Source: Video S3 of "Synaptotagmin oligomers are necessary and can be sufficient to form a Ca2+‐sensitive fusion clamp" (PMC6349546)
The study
The authors use a cell-free system of purified proteins and lipids. Small vesicles mimicking synaptic vesicles carry the v-SNARE VAMP2, with or without the calcium sensor Synaptotagmin1 (Syt1). They are added above a suspended bilayer containing t-SNAREs (Syntaxin1/SNAP25), which mimics the plasma membrane and spans 5 µm pores in a chip. Single vesicles are followed by confocal microscopy from below at 37 °C.

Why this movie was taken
It is one of a set comparing vesicles with no Syt1, wild-type Syt1 or Syt1 with the F349A point mutation, which destabilizes Syt1 ring-like oligomers. Here the vesicles carry VAMP2 and Syt1 F349A; calcium-addition experiments are shown in other movies. Red is ATTO647N-PE, a fluorescent lipid in the vesicle membrane, so a docked vesicle appears as a spot. Single panel; 15 frames, about 0.15 s apart, clock 0.00 to 2.10 s. A red bar at lower right is probably a scale bar; its length is not given.

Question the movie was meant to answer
How does a vesicle carrying the mutant Syt1 behave on the bilayer over time, in position and in fluorescence?

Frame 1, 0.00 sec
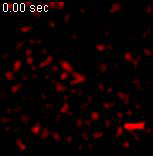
This is a stripped-down presynaptic release site. Small vesicles carry VAMP2 and Syt1 F349A above a suspended bilayer holding Syntaxin1/SNAP25. In neurons, Syt1 helps a vesicle dock by binding acidic lipids and t-SNAREs, while VAMP2 begins zippering with Syntaxin1 and SNAP25. Full zippering pulls the membranes together and fuses them. Syt1 is thought to restrain that last step until calcium arrives, and one proposal is that its ring-like oligomers act as the restraint, physically holding the membranes apart. F349A destabilizes the rings, so the mutant tests whether a vesicle that can still dock also stays unfused without calcium. A clamped vesicle should remain a compact spot, immobile or drifting with the fluid bilayer. A fusing one should release its ATTO647N-PE into the bilayer, and the signal should spread and fade within a fraction of a second.

At time zero, no vesicle can be confidently called docked. The ATTO647N signal is scattered in many weak, irregular patches, with a somewhat stronger group near the centre, and none stands out as a single bright, compact spot. Most of this is probably low-photon background, perhaps with some vesicles passing through the focal plane or labelled lipid already in the bilayer; one frame cannot separate these.

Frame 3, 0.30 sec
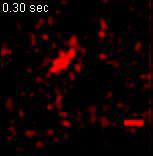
A vesicle carrying VAMP2 and Syt1 F349A has most likely just reached the bilayer. A strong ATTO647N-PE signal now stands well above everything else. At 0.15 s the strongest object was a faint arc less than one spot width away, so the same vesicle may already have been entering focus then. Arrival within one or two 0.15 s intervals fits a vesicle diffusing down from solution and being caught, probably by Syt1 binding acidic lipids and by VAMP2 starting to pair with the t-SNAREs. Capture is not yet proven, because a vesicle passing through focus would look the same for a frame or two.

The signal is elongated rather than round. A synaptic-sized vesicle is far below the resolution limit, so this is not its shape. It may be sliding on the fluid bilayer while being scanned; two close vesicles or early lipid spread are less likely alternatives. The signal is still concentrated, so nothing shows fusion yet.

The other weak patches rearrange completely between frames, which supports reading them as background.

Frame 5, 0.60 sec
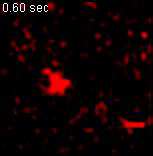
The vesicle is now almost certainly captured but still unfused, and it is moving along the bilayer. Its ATTO647N-PE signal stays in focus at 0.30, 0.45 and 0.60 s, whereas a free vesicle this small would probably diffuse away or out of focus. It shifts about one spot width over 0.3 s, which fits a vesicle tethered by Syt1–lipid contacts or partly zippered SNAREs. Those anchors sit in a fluid membrane, so they can slide with it. Both steps go roughly the same way, but two steps cannot separate random diffusion from bilayer drift.

The earlier elongation has given way to a more compact, irregular patch that remains strong. This argues against early lipid spread, since lipid freed by fusion should already have thinned into the bilayer. A small loss could be hidden because the spot's centre looks saturated. Some 0.3 s without fusion is too short to show that the mutant Syt1 clamps.

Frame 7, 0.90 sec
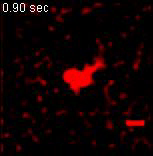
The vesicle is still docked, unfused and mobile on the bilayer, now about 0.6 s after it arrived. It makes two further steps, the second about twice as long, for a total of nearly one spot width. Both run roughly at right angles to its path up to 0.60 s. Unequal steps and a change of course fit random diffusion on anchors in a fluid membrane better than a steady bilayer drift. Probably only a few Syt1–lipid or SNARE contacts hold it. An intact Syt1 ring should bind the bilayer at many points at once and slow the vesicle, so weakened oligomers could explain this mobility, but that needs the wild-type movie for comparison.

The ATTO647N-PE signal has also grown by about half since 0.60 s, with a larger saturated core, so the vesicle is not losing label; it has probably settled more squarely into focus at the membrane. At 0.90 s the patch has a one-sided arm. Fusion should instead send lipid outward in all directions while the centre dims. The arm is more likely movement during scanning or overlap with background, though the start of fusion cannot be fully excluded in this frame.

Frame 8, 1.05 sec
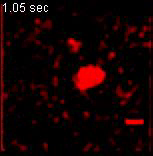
The vesicle is still docked and unfused about 0.75 s after arrival, and this frame largely settles the doubt raised at 0.90 s. Had fusion begun then, ATTO647N-PE would have kept spreading through the fluid bilayer and the core would have dimmed. Instead the one-sided arm is gone and the label is again a strong, compact patch. The arm was therefore probably movement during the scan or overlap with background, although saturation still prevents an exact comparison of intensity.

The vesicle has also shifted by a bit under half a spot width, toward the side where the arm lay. Its tethers thus still hold it at the membrane while sliding within it, so the mutant Syt1 and SNAREs have not fixed it in place. Probably the SNAREs are only partly zippered, but lipid label cannot show this, or whether residual Syt1 clamping or simply slow SNARE assembly is delaying fusion.

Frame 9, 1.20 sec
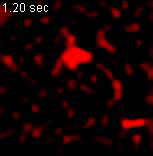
The vesicle remains docked and has probably moved only modestly. This frame is magnified relative to its neighbours, scale bar and background grain included, so most of its apparent jump is reframing. Measured against the bar, the step is about a quarter to just over half a spot width in 0.15 s, similar to the earlier ones. That still fits a vesicle sliding on a few Syt1–lipid or SNARE contacts anchored in a fluid membrane. Whether the weakened rings cause this mobility needs the wild-type comparison.

The strong ATTO647N-PE patch is smaller and more irregular, with weak arms, and the magnification makes the true shrinkage larger than it looks. Fast movement during the scan or vertical wobble could explain this. Early lipid escape through a fusion pore is also possible, since some label would thin into the bilayer while the rest stayed behind. The core still looks saturated, however, no broad halo surrounds it, and the arms and nearby arcs resemble patches across the whole field, so fusion is not shown. If a pore has opened, the core should dim sharply within the next frame or two; recovery would mean the vesicle is still intact about 0.9 s after arrival.

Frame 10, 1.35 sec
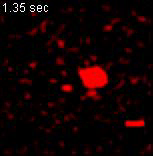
The vesicle is still docked and intact about 1 s after arrival, so the pore considered at 1.20 s probably never opened. A fusing vesicle would have lost its ATTO647N-PE into the bilayer by now. Instead the label is again a strong, compact patch, broader than at 1.20 s, with no diffuse signal left at its former site. The earlier shrinkage more likely came from fast movement during the scan or a brief tilt out of focus. Saturation could still hide a small lipid loss.

The vesicle now sits within about a sixth of a spot width of where it was at 1.05 s. The large apparent jump since 1.20 s mostly undoes that frame's magnification, and the real step is probably about half a spot width or less. Such a short excursion and return fits diffusion on anchors that slide with the fluid membrane, probably a few Syt1–lipid contacts or partly zippered SNAREs. Replacement by a second vesicle would need a departure and an arrival at nearly the same place within one interval. Staying unfused this long does not show that F349A clamps, because SNARE assembly may simply be slow.

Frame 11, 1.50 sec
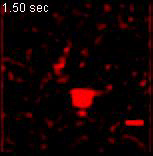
The vesicle is still docked and unfused about 1.2 s after it was caught, and it has now made its clearest large step, about 0.9 of a spot width in 0.15 s. If the spot is roughly half a micrometre wide, this step together with the shorter earlier ones suggests diffusion of very roughly a tenth of a µm²/s. A free vesicle this small should move far more than ten times faster, so the mutant vesicle is probably held at the membrane by Syt1–lipid or partly zippered SNARE contacts that move with the fluid lipids.

ATTO647N-PE remains concentrated in one strong patch, with no spreading signal left at its former site. The patch is slightly smaller, with a flat edge and a thin side arm, as expected if the vesicle moved while being scanned; this change is within the earlier flicker. A weak streak elsewhere is neither centred on the vesicle nor on its former site, so it is a poor match for released lipid.

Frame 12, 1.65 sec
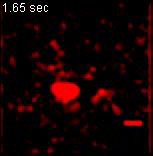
The vesicle is still docked, unfused and mobile about 1.35 s after capture, now sliding roughly 0.7 of a spot width in 0.15 s. It has turned by about a right angle from the previous step, which favours random diffusion over steady drift. Two large steps in a row suggest that this mobility belongs to the way the vesicle is attached rather than to one slip: Syt1–lipid or partly zippered SNARE contacts keep it at the membrane, while their anchors diffuse within the fluid bilayer.

The ATTO647N-PE patch is broader than at 1.50 s, but its core stays strong and most of its former site is dark. A full fusion would thin the label in all directions and dim the centre, so widening without loss better fits movement during the scan or a return to sharper focus, though saturation could hide a small loss. The weak arc to one side is separated from the vesicle by a dark gap, so it is more likely background than released lipid.

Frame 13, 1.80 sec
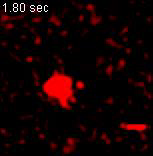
The vesicle is still docked about 1.5 s after capture, with no clear sign of fusion, but it has moved less: about 0.3 to 0.4 of a spot width, against 0.7 to 0.9 in each of the previous two intervals. Random diffusion on anchors in a fluid bilayer naturally gives occasional short steps, so one does not show that Syt1 or more SNAREs have gripped the vesicle more tightly.

The ATTO647N-PE patch has grown for a second interval and is now the largest so far, with a short arm on one side, while its core remains strong. Because the display saturates, a brighter spot also looks larger, so sharper focus or less movement during the scan could explain this. The beginning of lipid release is possible: in this kind of assay, fusion shows as a burst and then a sudden drop at the vesicle, with a rise in the ring around it (PMC7220375). Here the edge is still fairly sharp and no even halo surrounds the patch. The small separate spot beside it is probably background. If a pore has opened, the label should spread and dim in the next frame.

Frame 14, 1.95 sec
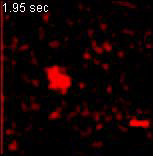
The vesicle is still docked and apparently unfused about 1.65 s after capture, so the pore considered at 1.80 s probably did not open. Lipid release should have left a broad, thinning halo. Instead ATTO647N-PE has drawn back to a smaller patch with a strong core, the place where the arm lay is dark, and the surrounding bilayer is no brighter than background. The patch has lost about 40% of its area, but only to the size it had at 1.50 s. Growth followed by shrinkage therefore fits changing focus or movement during the scan, although saturation could still hide some loss of lipid.

The vesicle again moves only about 0.3 to 0.4 of a spot width, with a small uncertainty from reframing. Two short steps could mean more SNARE or Syt1–lipid contacts, but steps this short also came earlier, before the large ones, so chance pauses in diffusion are equally plausible.

The small neighbouring spot persists, dimmer, so calling it background is less secure; it could be a faint second particle.

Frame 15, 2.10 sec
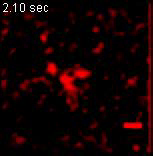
The vesicle has probably fused, about 1.7–1.9 s after it was caught and with no calcium addition described for this movie. The compact ATTO647N-PE spot has broken into separate, uneven patches spread over nearly twice its former width, with dark gaps where the core was continuous. The core has lost roughly 40% of its signal, while the ring around it has risen about fourfold, above any earlier frame. A drop at the vesicle with a rise in the surrounding ring is how lipid release is recognised in this kind of assay (PMC7220375). Lipid entering a fluid bilayer should spread about a micrometre in 0.15 s, and few photons per pixel would make it look patchy.

Probably enough SNAREs finished zippering to open and widen a pore, and the weakened Syt1 rings could not hold them back. The shorter steps just before may reflect tighter SNARE engagement, but could be chance. Simple detachment should not leave scattered label around the site. A brief loss of focus is harder to exclude, because it too can break up a docked vesicle's spot; with no later frame, neither recovery nor final fading can be seen.

The mutant thus seems to allow docking, then only a brief delay. One vesicle cannot prove lost clamping; that needs the wild-type comparison.

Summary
This cell-free system rebuilds a presynaptic release site. Vesicles carrying VAMP2 and Syt1 F349A meet a bilayer holding Syntaxin1/SNAP25. Syt1 can tether a vesicle through acidic lipids and t-SNAREs, while SNARE zippering drives fusion; in one proposal, Syt1 rings delay it until calcium arrives.

At 0.00 s no docked vesicle could be identified, and a faint arc at 0.15 s may have been one entering focus. By 0.30 s a vesicle had reached the bilayer. Its ATTO647N-PE signal grew until 0.90 s, and it stayed in focus as a strong spot through 1.95 s, sliding along the membrane by about a third to nearly one spot width per interval, with the largest clear steps between 1.35 and 1.65 s. An apparent jump out and back at 1.20 s comes mostly from that frame being magnified. Its anchors, probably Syt1–lipid or partly zippered SNARE contacts, apparently moved within the fluid bilayer. Shape changes at 0.90, 1.20 and 1.80 s reversed, so none was convincing lipid release. By 2.10 s the core had weakened and broken into scattered patches while the ring around it brightened, probably because the vesicle fused and its lipid spread into the bilayer.

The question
The movie answers most of it for one vesicle. The mutant vesicle docks by 0.30 s, remains mobile and keeps a strong, concentrated signal for about 1.65 s, then abruptly loses its compact spot by 2.10 s. The frames at 0.90, 1.35 and 1.65 s show changing position with retained fluorescence; 1.95 to 2.10 s shows the loss. This suggests docking, diffusion and then spontaneous fusion, with no calcium addition described, as expected if the mutant clamps poorly.

The companion movies support this reading. A wild-type Syt1 vesicle stays at one place for about eight minutes, while another F349A vesicle wanders and then broadens, dims and vanishes, and a vesicle without Syt1 is gone within about half a second. In a related study, about 60% of F349A vesicles were still unfused 2 s after docking, against 95% with wild-type Syt1 and 17% without Syt1, and about 85% of F349A vesicles eventually fused spontaneously (PMC7220375). Fusion here is likely rather than certain: the display saturates, no later frame follows, and the clamped wild-type spot also breaks up at times and recovers.

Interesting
The docked vesicle wanders rather than drifting one way: its path turns by about a right angle near 0.60 s and again near 1.50 s, by far more than the scale bar shifts. Its attachment is probably loose, with few anchors (moderately sure), and the stationary wild-type vesicle suggests that intact oligomers pin it. Tracking many vesicles while varying Syt1, VAMP2 and acidic-lipid content would test this.

Fusion apparently waits nearly 2 s, and shorter steps precede it. More SNAREs may engage before the pore opens, or residual Syt1 action may delay it, which the slower fusion of F349A than of Syt1-free vesicles in the related study would fit. The slowing itself could be chance (low confidence), since equally short steps occur earlier. SNARE assembly followed by FRET in each vesicle would separate these.

Uneven bright patches remain at 2.10 s. They may be noisy sampling of spreading lipid, but hemifusion, with only outer-leaflet mixing, is also possible (low confidence), because a lipid label does not report an open pore. A soluble content dye, unsaturated intensities and faster, longer recording would distinguish full fusion, hemifusion and a brief loss of focus.

